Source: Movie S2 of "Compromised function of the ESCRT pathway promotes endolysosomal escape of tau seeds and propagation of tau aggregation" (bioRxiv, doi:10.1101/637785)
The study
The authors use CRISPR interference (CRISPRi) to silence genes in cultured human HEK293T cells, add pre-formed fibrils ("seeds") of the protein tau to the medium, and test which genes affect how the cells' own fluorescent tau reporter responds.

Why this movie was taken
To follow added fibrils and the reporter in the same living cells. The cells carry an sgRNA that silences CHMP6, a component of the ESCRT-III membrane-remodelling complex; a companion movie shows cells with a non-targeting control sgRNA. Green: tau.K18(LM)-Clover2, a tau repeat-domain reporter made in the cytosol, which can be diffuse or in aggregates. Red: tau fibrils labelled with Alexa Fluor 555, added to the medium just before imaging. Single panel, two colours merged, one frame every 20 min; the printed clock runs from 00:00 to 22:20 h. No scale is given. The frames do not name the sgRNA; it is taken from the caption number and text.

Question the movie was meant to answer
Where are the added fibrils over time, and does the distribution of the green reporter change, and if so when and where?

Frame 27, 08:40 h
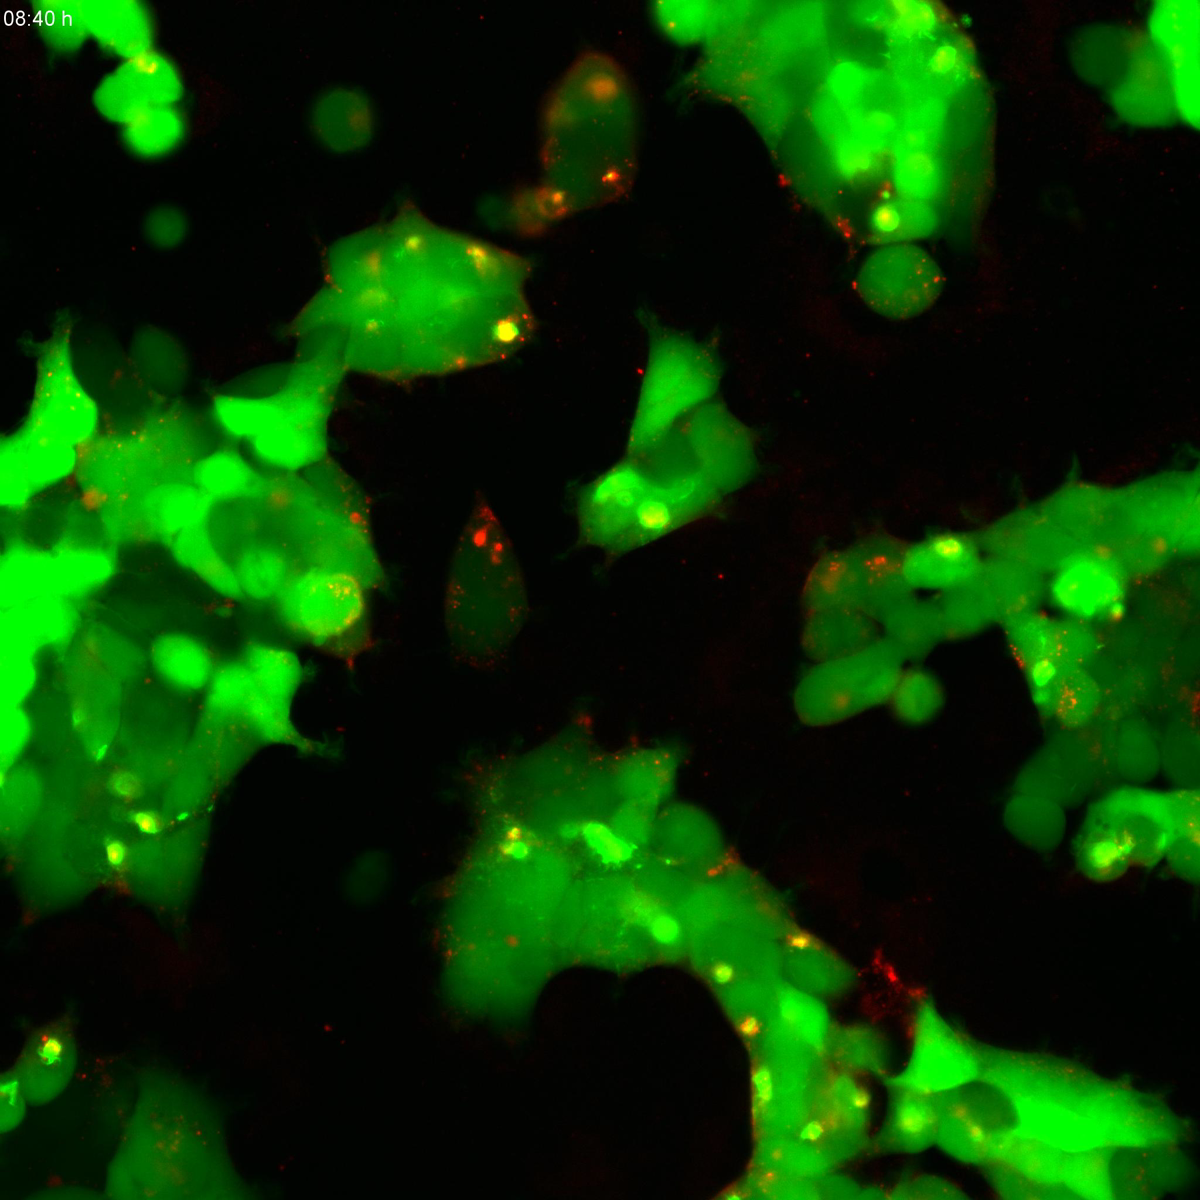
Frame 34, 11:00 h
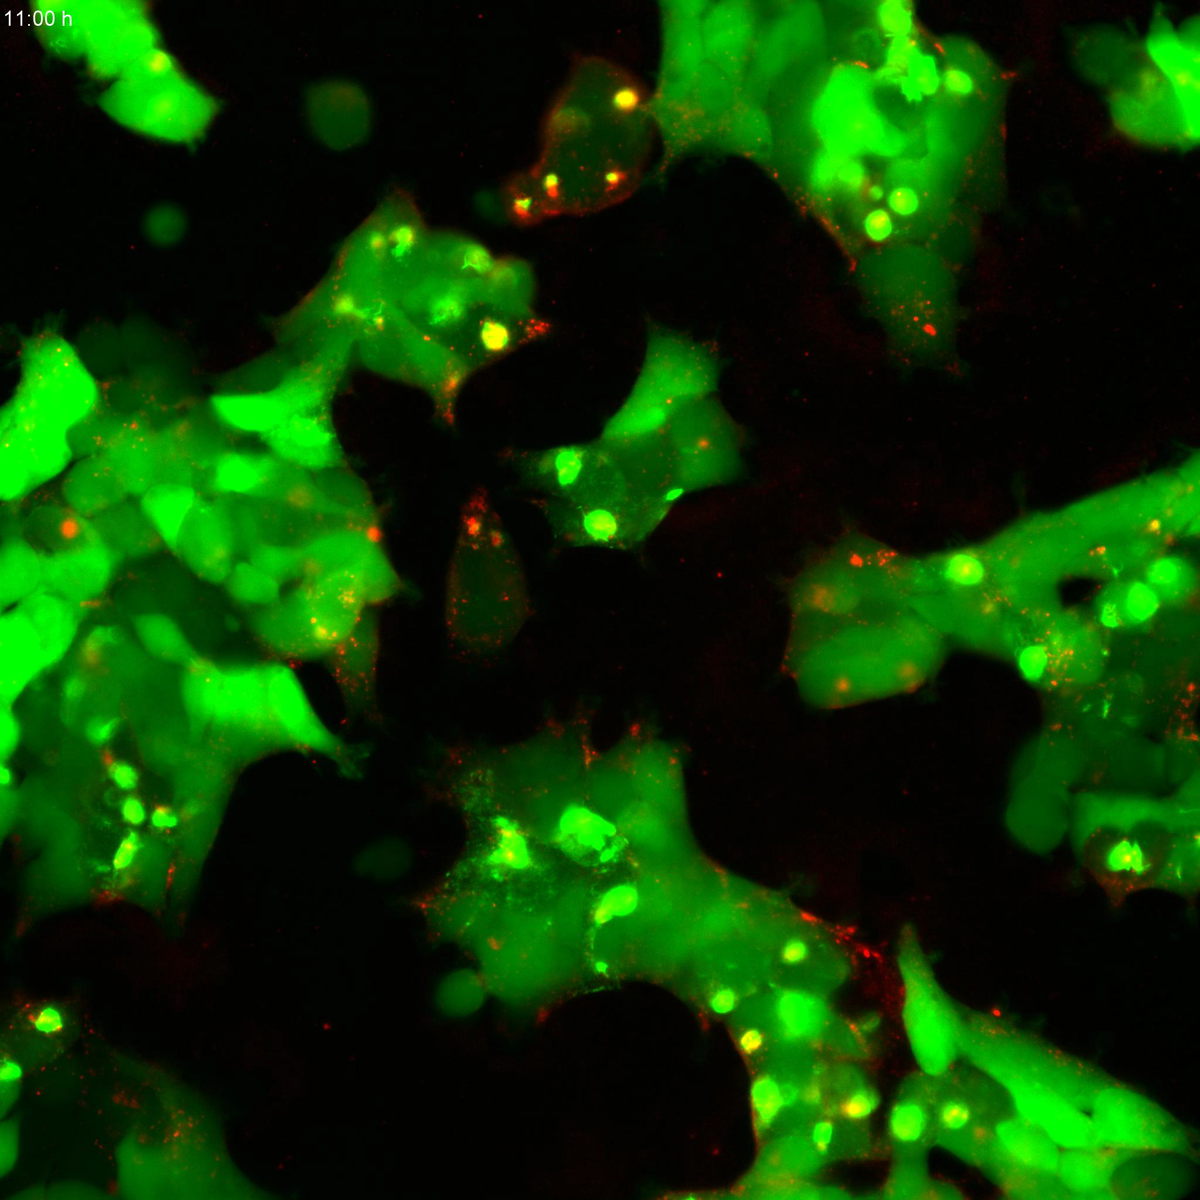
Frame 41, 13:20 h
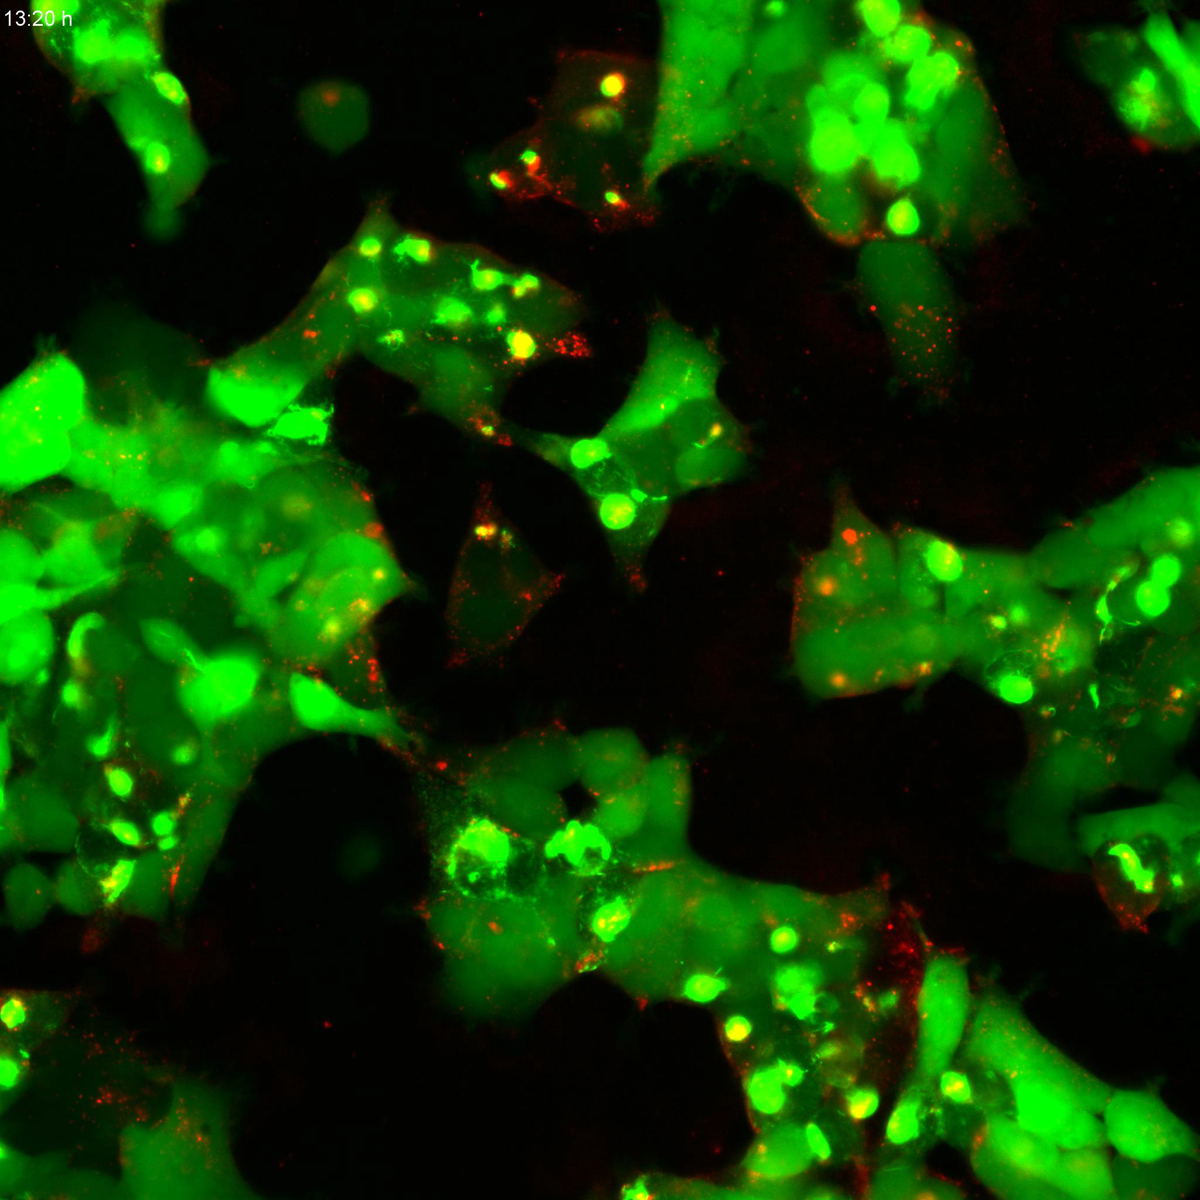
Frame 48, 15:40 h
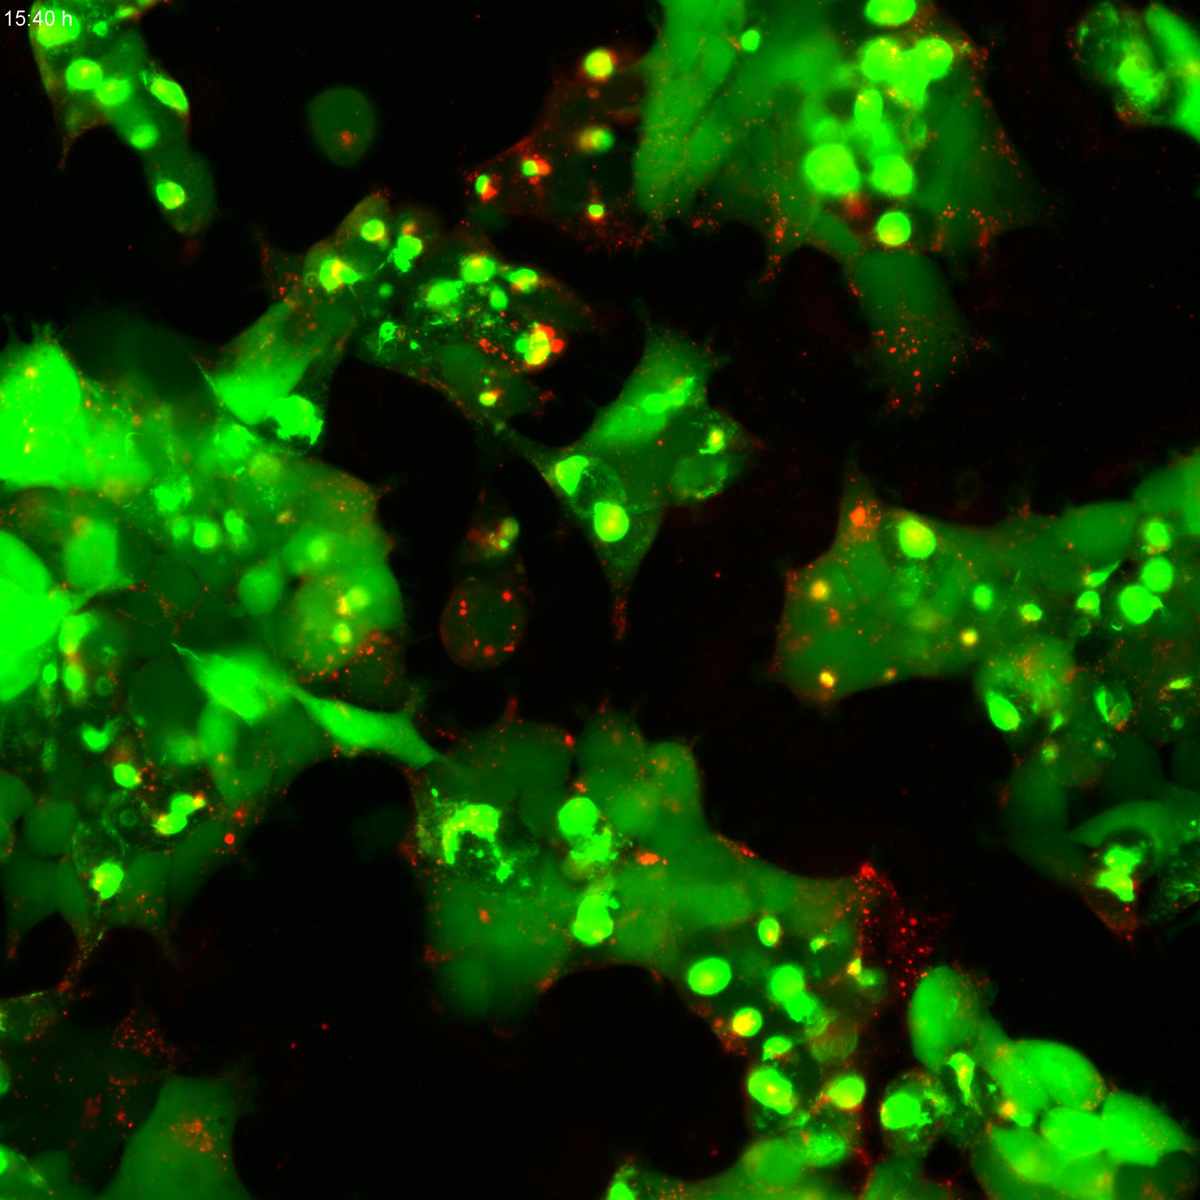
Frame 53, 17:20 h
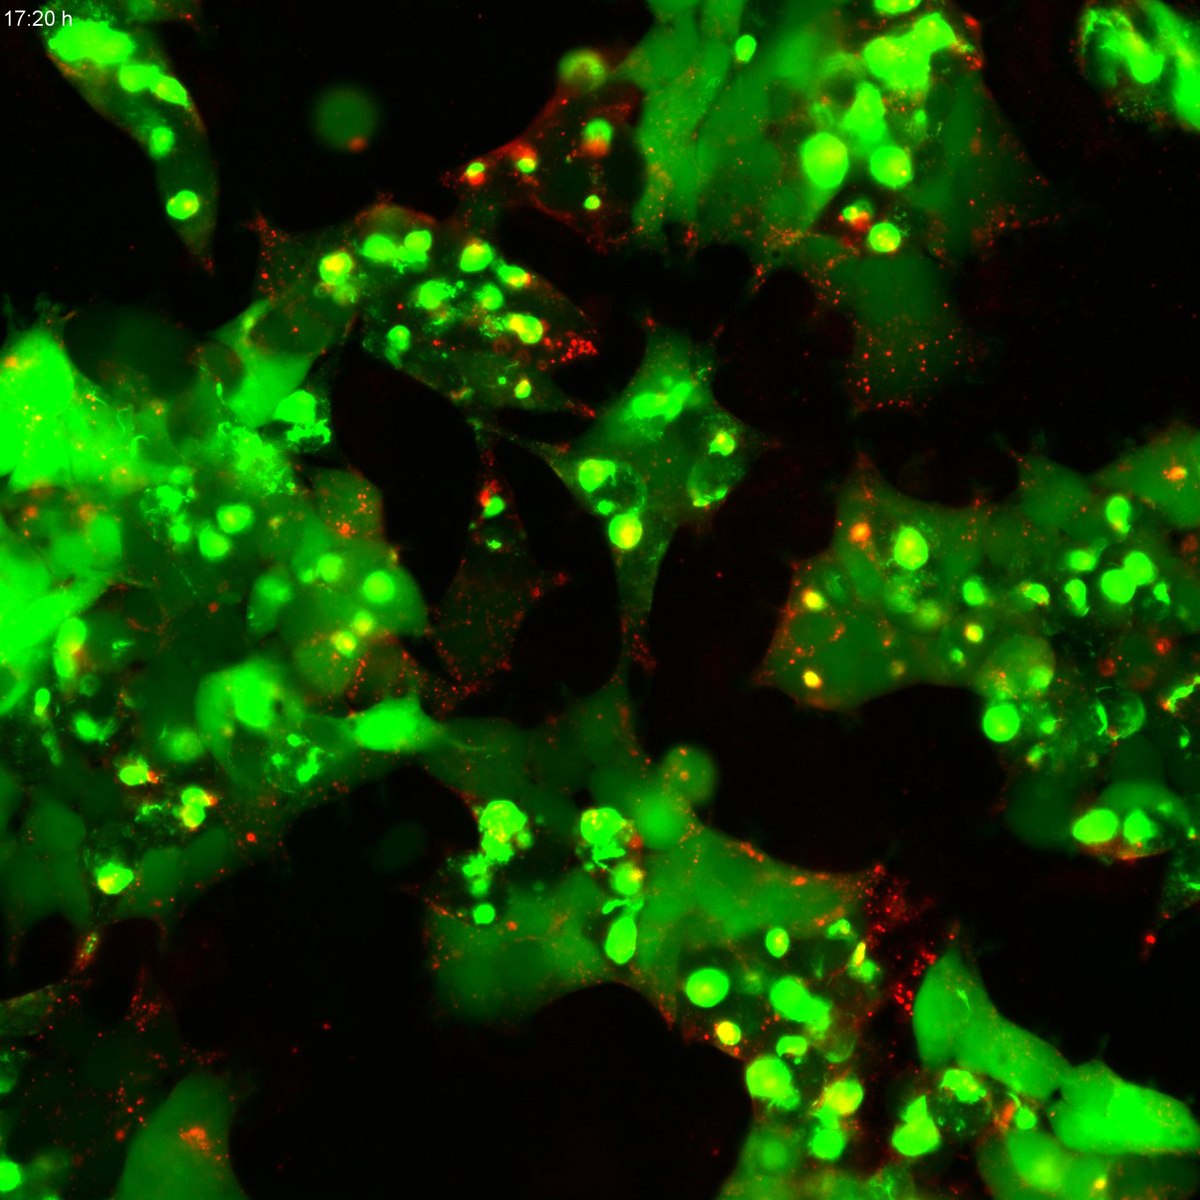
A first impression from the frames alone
A highly expressing cell goes from smooth reporter to a mesh within about 20-40 min, with no visible fibril cluster at the site. Seen: reporter next to the bright crescent looks smooth at 10:40 h, ragged at 11:00 h and like a speckled mesh at 11:20 h. The mesh then densifies into one angular body by about 14:40-15:00 h and persists. Compact inclusions in the upper island and lower chain instead grew over hours on fibril-positive spots. The notes do not describe this event. Inference: aggregation may take two routes, slow growth on a visible seed cluster or a fast, multi-site cascade in a cell with a large soluble pool and a sub-resolution seed. The mesh could also be an existing aggregate uncovered as a bright overlying cell moved.

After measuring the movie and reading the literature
A bright cell's tau turns into a mesh
One brightly glowing cell switches from smooth to mesh-like tau between frames 20 minutes apart and then loses dissolved tau over about three hours; similar meshes are seen by eye at about seven other sites, and what triggers them is untested.

What cannot be tested here comes first: there is no z-stack, no imaging faster than 20 minutes and no unclipped green signal, so the cause of the event and total reporter are unknown.

The event is real in the one cell measured. A very bright cell at the top right of the left island has smooth reporter at 10:40 h, ragged reporter at 11:00 h and a mesh by 11:20-12:00 h. Texture in the mesh arms rises from 3.3 at frame 33 to 11.0 at frame 39, with no marked whole-frame change. Cytosol beside the body falls from 229 to 148 in 80 minutes and to 52 by frame 45, while the free edge is nearly fixed until about frame 40. Recruitment of soluble reporter explains this better than uncovering of an old aggregate. Against it, the cytosol box varied between 213 and 242 beforehand, two of three neighbour boxes fluctuated, and late edge retraction adds to the last values. Onset is fast, but conversion takes about three hours.

The statement that no fibril cluster is visible is not confirmed. A red spot of above-median contrast lies near the future body from frame 31. Its position jumps between frames, and 30-40% of random points in bright cells have such a spot within 20 pixels, so it is not shown to be the seed.

The two-route idea is not supported. By eye, mesh or speckle forms occur at about five further sites in this movie and two in the control movie, some in dimmer cells. They therefore do not require CHMP6 loss or very high expression, though soluble loss was not measured there. At one lower-island site a fibril cluster and compact body precede the speckles. A shape analysis linking irregular bodies to brightness was contaminated by smooth bright cells. With a filter that gives no hits before aggregation, none of four frames is significant, yet irregular bodies still had brighter prior surroundings in three of four. With at most 16 irregular bodies, a weak link remains possible. Only one compact inclusion could be tracked, growing over about three hours.

The paper reports rapid large aggregates within 12 hours, and Figs 3C and 4A show mixed shapes or coarse stills; the passages read do not describe this transition. The nearest paper opened describes fast and slow seeded tau inclusions in slice cultures. What remains new is the timing in one cell: low novelty.

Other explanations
1. Pre-existing aggregate uncovered by a moving bright cell (about 0.07). For: crowded single plane, clipped green, some neighbour boxes fluctuate. Against: nearly stationary edge, left lobe still bright, progressive loss of diffuse signal. The deciding z-stack does not exist.
2. Separate fast, expression-driven route without a visible seed (about 0.1). For: the cell is bright; unfiltered blobs gave rho -0.24 to -0.37 between compactness and prior brightness, p 0.001-0.011, with less red in irregular bodies; after filtering, median prior brightness was still higher for irregular bodies in 3 of 4 frames (147 v 108, 111 v 88, 145 v 87; reversed 74 v 103 with one irregular body), and red was lower in 2 of 4. Against: the unfiltered analysis already counted 16-21 irregular objects at f3-16, which are mostly smooth bright cells; with the sharp-rim filter (none at f3-16) rho is -0.02 to -0.15, p 0.27-0.90. With 1-16 irregular bodies, this is lack of evidence, not evidence of no effect. Growth rate versus expression was not tested: one compact inclusion was tracked (17 to 564 px, f18-27, 3 h) and two tracks failed.
3. Focus, compression, repeated or spliced frame (about 0.02). Whole-frame difference is 7.98 at f34 against 7.19 and 6.84 beside it, a small rise, not a jump.
4. Cell death or rounding (about 0.01): the cell remains attached for hours.

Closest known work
Nearest opened: PMC7882582 (Croft 2021, passages). Seeded P301L tau-Dendra2 in slice cultures forms inclusions from soluble tau over 12-96 h, with fast (hours) and slow (days) formation in a supplement. Same: soluble tagged tau converts, at varied speed. Differs: neurons, longer scale. Left as new: one HEK cell with mesh onset within 20 min and about 3 h of soluble loss, a detail rather than a principle.
PMC12934672 (2026 preprint, passages): HEK293T tau biosensor imaged every 15 min, labelled seeds; cytosolic aggregates first, then nuclear ones without exogenous seed by secondary seeding. Differs: nuclear focus, lipofected seeds.
PMC9894937 (Saha 2023, passages): TauRD-Y inclusions are fibrillar and VCP generates seeds. Differs: steady-state lines.
PMC11707990 (not opened; search abstract): cytoplasmic seeding within hours. Sanders 2014 (PMC4171396) could not be opened: recalled lead only.

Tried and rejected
Whole-field texture-step detector: first run broken by NaNs; in the rerun most top hits were dark sites that cells could have moved into, so it was not used for counting, and the event itself is not among its top 30. Unfiltered blob shape against prior brightness: significant, but contaminated by smooth bright cells. Masking of red by bright green: red peaks are more frequent in the brightest green, so gross masking is unlikely, but some red could follow green. Backward tracking of two of three compact inclusions failed. Total reporter: impossible because of clipping.

